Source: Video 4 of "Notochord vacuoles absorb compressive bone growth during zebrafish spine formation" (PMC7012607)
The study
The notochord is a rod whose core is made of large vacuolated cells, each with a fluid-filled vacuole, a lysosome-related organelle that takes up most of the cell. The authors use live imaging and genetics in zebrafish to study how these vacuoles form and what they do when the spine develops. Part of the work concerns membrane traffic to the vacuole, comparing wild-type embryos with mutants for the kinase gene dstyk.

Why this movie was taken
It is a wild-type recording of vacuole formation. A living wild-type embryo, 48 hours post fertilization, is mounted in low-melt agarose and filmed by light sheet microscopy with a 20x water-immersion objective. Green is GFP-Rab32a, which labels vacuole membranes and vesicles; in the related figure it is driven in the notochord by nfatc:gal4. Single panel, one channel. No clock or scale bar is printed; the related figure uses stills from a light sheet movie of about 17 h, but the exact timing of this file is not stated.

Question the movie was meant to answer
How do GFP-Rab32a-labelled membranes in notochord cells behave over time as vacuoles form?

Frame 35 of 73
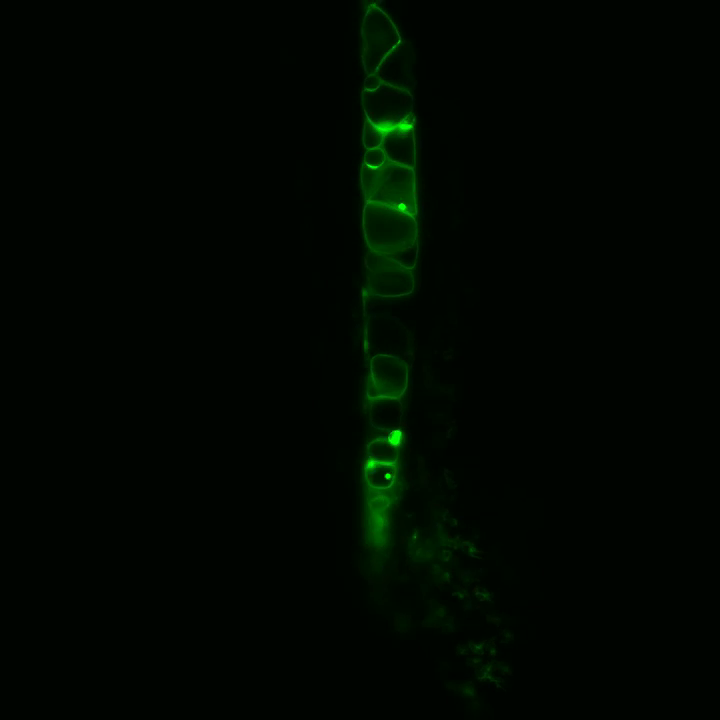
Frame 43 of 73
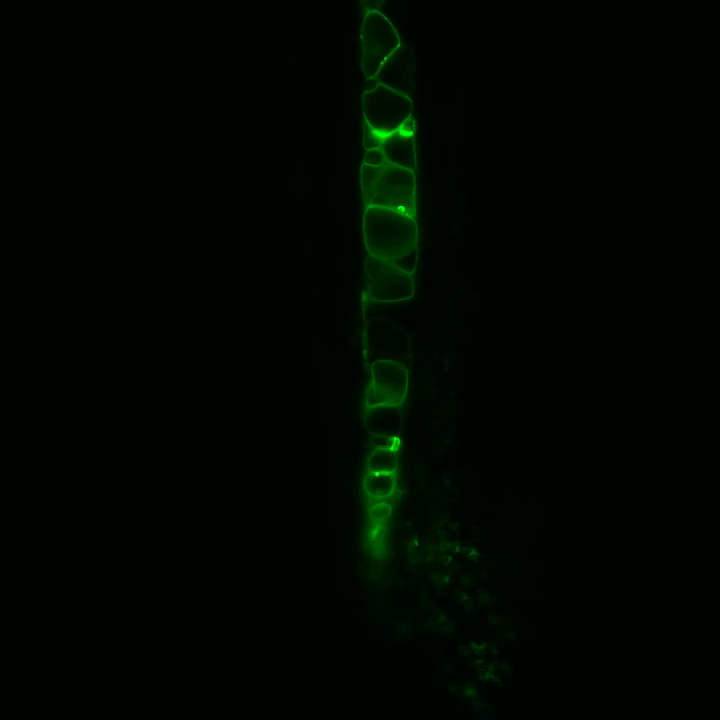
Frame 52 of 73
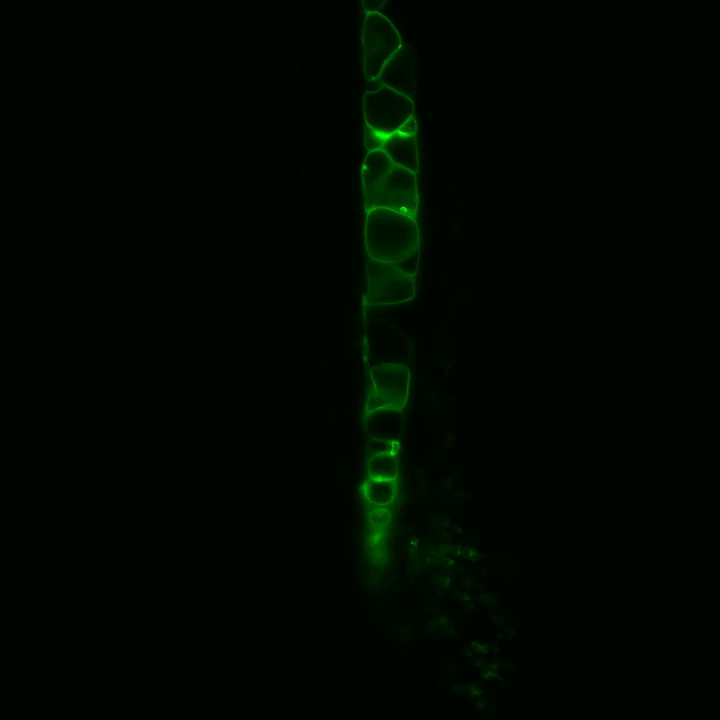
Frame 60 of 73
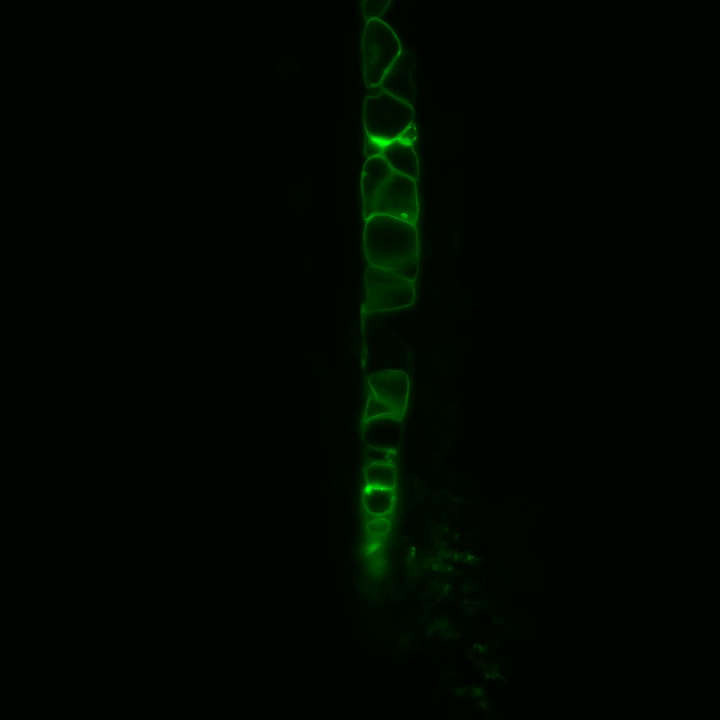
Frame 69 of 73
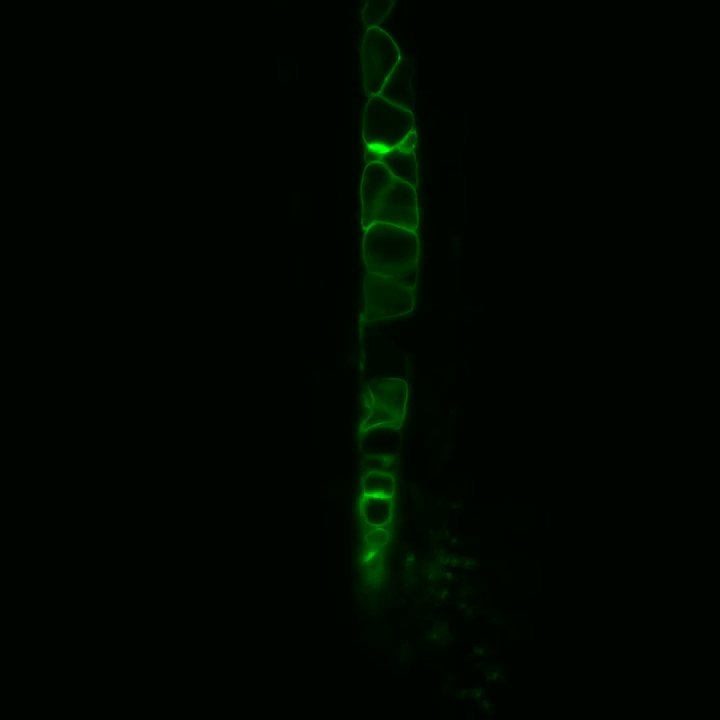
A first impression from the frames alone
A whole round vacuole merges with its tailward neighbour. Seen: the round vacuole is a closed ring through frame 45. By frame 49 its tailward wall is gone and its headward membrane has become an arch over one continuous dark lumen, which stays open to frame 69. Adjacent walls and the hazy oblique boundary remain, so a general focus shift is a poor explanation. Inference: large compartments fuse with each other late in vacuole maturation, adding membrane and lumen in one step, alongside any small-vesicle delivery. Known: lysosome-related organelles can fuse homotypically. The opening falls between two recorded images, and one section cannot prove content mixing.

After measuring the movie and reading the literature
Slow vacuole fusion the paper already shows
In one living fish embryo's notochord, a small round compartment pressed against a larger one loses the wall between them in the filmed section, an event the source paper itself describes and marks as slow vacuole fusion in Figure 5C.

Three tests that fusion needs cannot be run here: content mixing, a plasma-membrane boundary, and a z-stack. What follows is one ring, in one embryo, in one section.

Each mature notochord cell carries one giant vacuole, so where its membrane comes from matters. The first reader saw a small round vacuole open into its tailward neighbour. That is real in the pixels, and it is what the movie was published to show.

The file holds 17 distinct images. In the first eleven the small vacuole is a closed ring against the larger compartment. The contact starts 2.8 times brighter than the opposite wall and fades unevenly, dipping at frame 31 and rebounding, to 0.95 in the last closed image. In the next image the shared wall has no peak while the headward wall persists, and the arch stays open to the end. The images register within a pixel and the wall below stays sharp.

Some measurements go the other way. The right flank dims from 62 to 47, and two walls broaden by 2 pixels. The first open lumen is not uniform, 25 against 38, and clears over later images. A local shift in depth therefore stays a rival, at about 12 percent.

The likeliest explanation is fusion of a docked pre-vacuolar compartment with a main vacuole. The paper says this: compartments of about 5 micrometres dock for about two hours and fuse after about two more, and Figure 5C marks this very ring with an asterisk, closed at 08:30 and open at 09:30. Figure 5-figure supplement 1 has only stills of fragmented vacuoles. The first reader's "homotypic" label and general statement about late maturation are not tested by one Rab32a marker and one firm event.

A second ring loses its wall peak, but only in the last image. No clear equivalent appears in the 29 images of wild-type Video 3. In the 35 images of mutant Video 5, no large touching pair in three clusters shows lasting wall loss, though small vesicles could not be scored. An independent dstyk study reports membranes gradually fusing in wild type and mostly failing to in mutants.

One detail is left. A punctum appears where the lost wall met the flank and fades: excess 654 before, then 3332, 1862, 775, 509. It is visible but unmarked in Figure 5C. Residual wall or passing vesicle, one case cannot say. The main finding is sound and not new.

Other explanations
1. Local z-motion or rotation takes the wall out of the section (about 12%). For: f31 dip and rebound, right-flank dimming, mild broadening, sloping lumen. Against: the headward arch stays and brightens slightly, the wall below sharpens, the opening persists for 6 images.
2. Partial opening with wall intact elsewhere in z (about 5%). Cannot be tested.
3. Two cells merging or one rupturing (about 2%). No membrane marker; no collapse of outline seen.
4. Decoding artefact (<1%). Images are duplicated, but the open arch is also in the published 09:30 still.

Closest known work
PMC7012607 (source, passages read, Figure 5 and its supplement viewed): identical event, called carrier/vacuolino-to-vacuole fusion rather than homotypic fusion. Nothing in the main claim is left as new; only the unmarked punctum is not discussed in the passages read.
PMC6981171 (opened, passages read), nearest independent paper: time-lapse at 20-30 hpf with an internal-membrane dye; membranes gradually fuse in wild type and mostly do not in dstyk mutants. Same process; earlier stage and other label; no single docked ring in the passages read.
PMC12230059 (opened, no match for notochord or vacuolino): general SNARE review.
Faraco et al. 2017 (plant vacuolinos), cited by the source: not found in two searches, not read.

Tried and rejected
Whole-field defocus or stage jump: not supported, though slight local z-motion stays open. Repeated frames as cause: rejected. Steady fading of the contact before opening: rejected, dips at f31 and rebounds. Rounding or flattening as a predictor: ring is 16.5 x 20.25 px at f44 against 18.25 x 17.25 at f27, one event, no claim. Clock: Figure 5C stills matched by eye suggest ~30 min per distinct image, unverified; if so the ring is docked at least ~5 h before opening, longer than the ~4 h in the text, but this is not a tested contradiction. Every distinct image of Videos 3 and 5 rechecked.

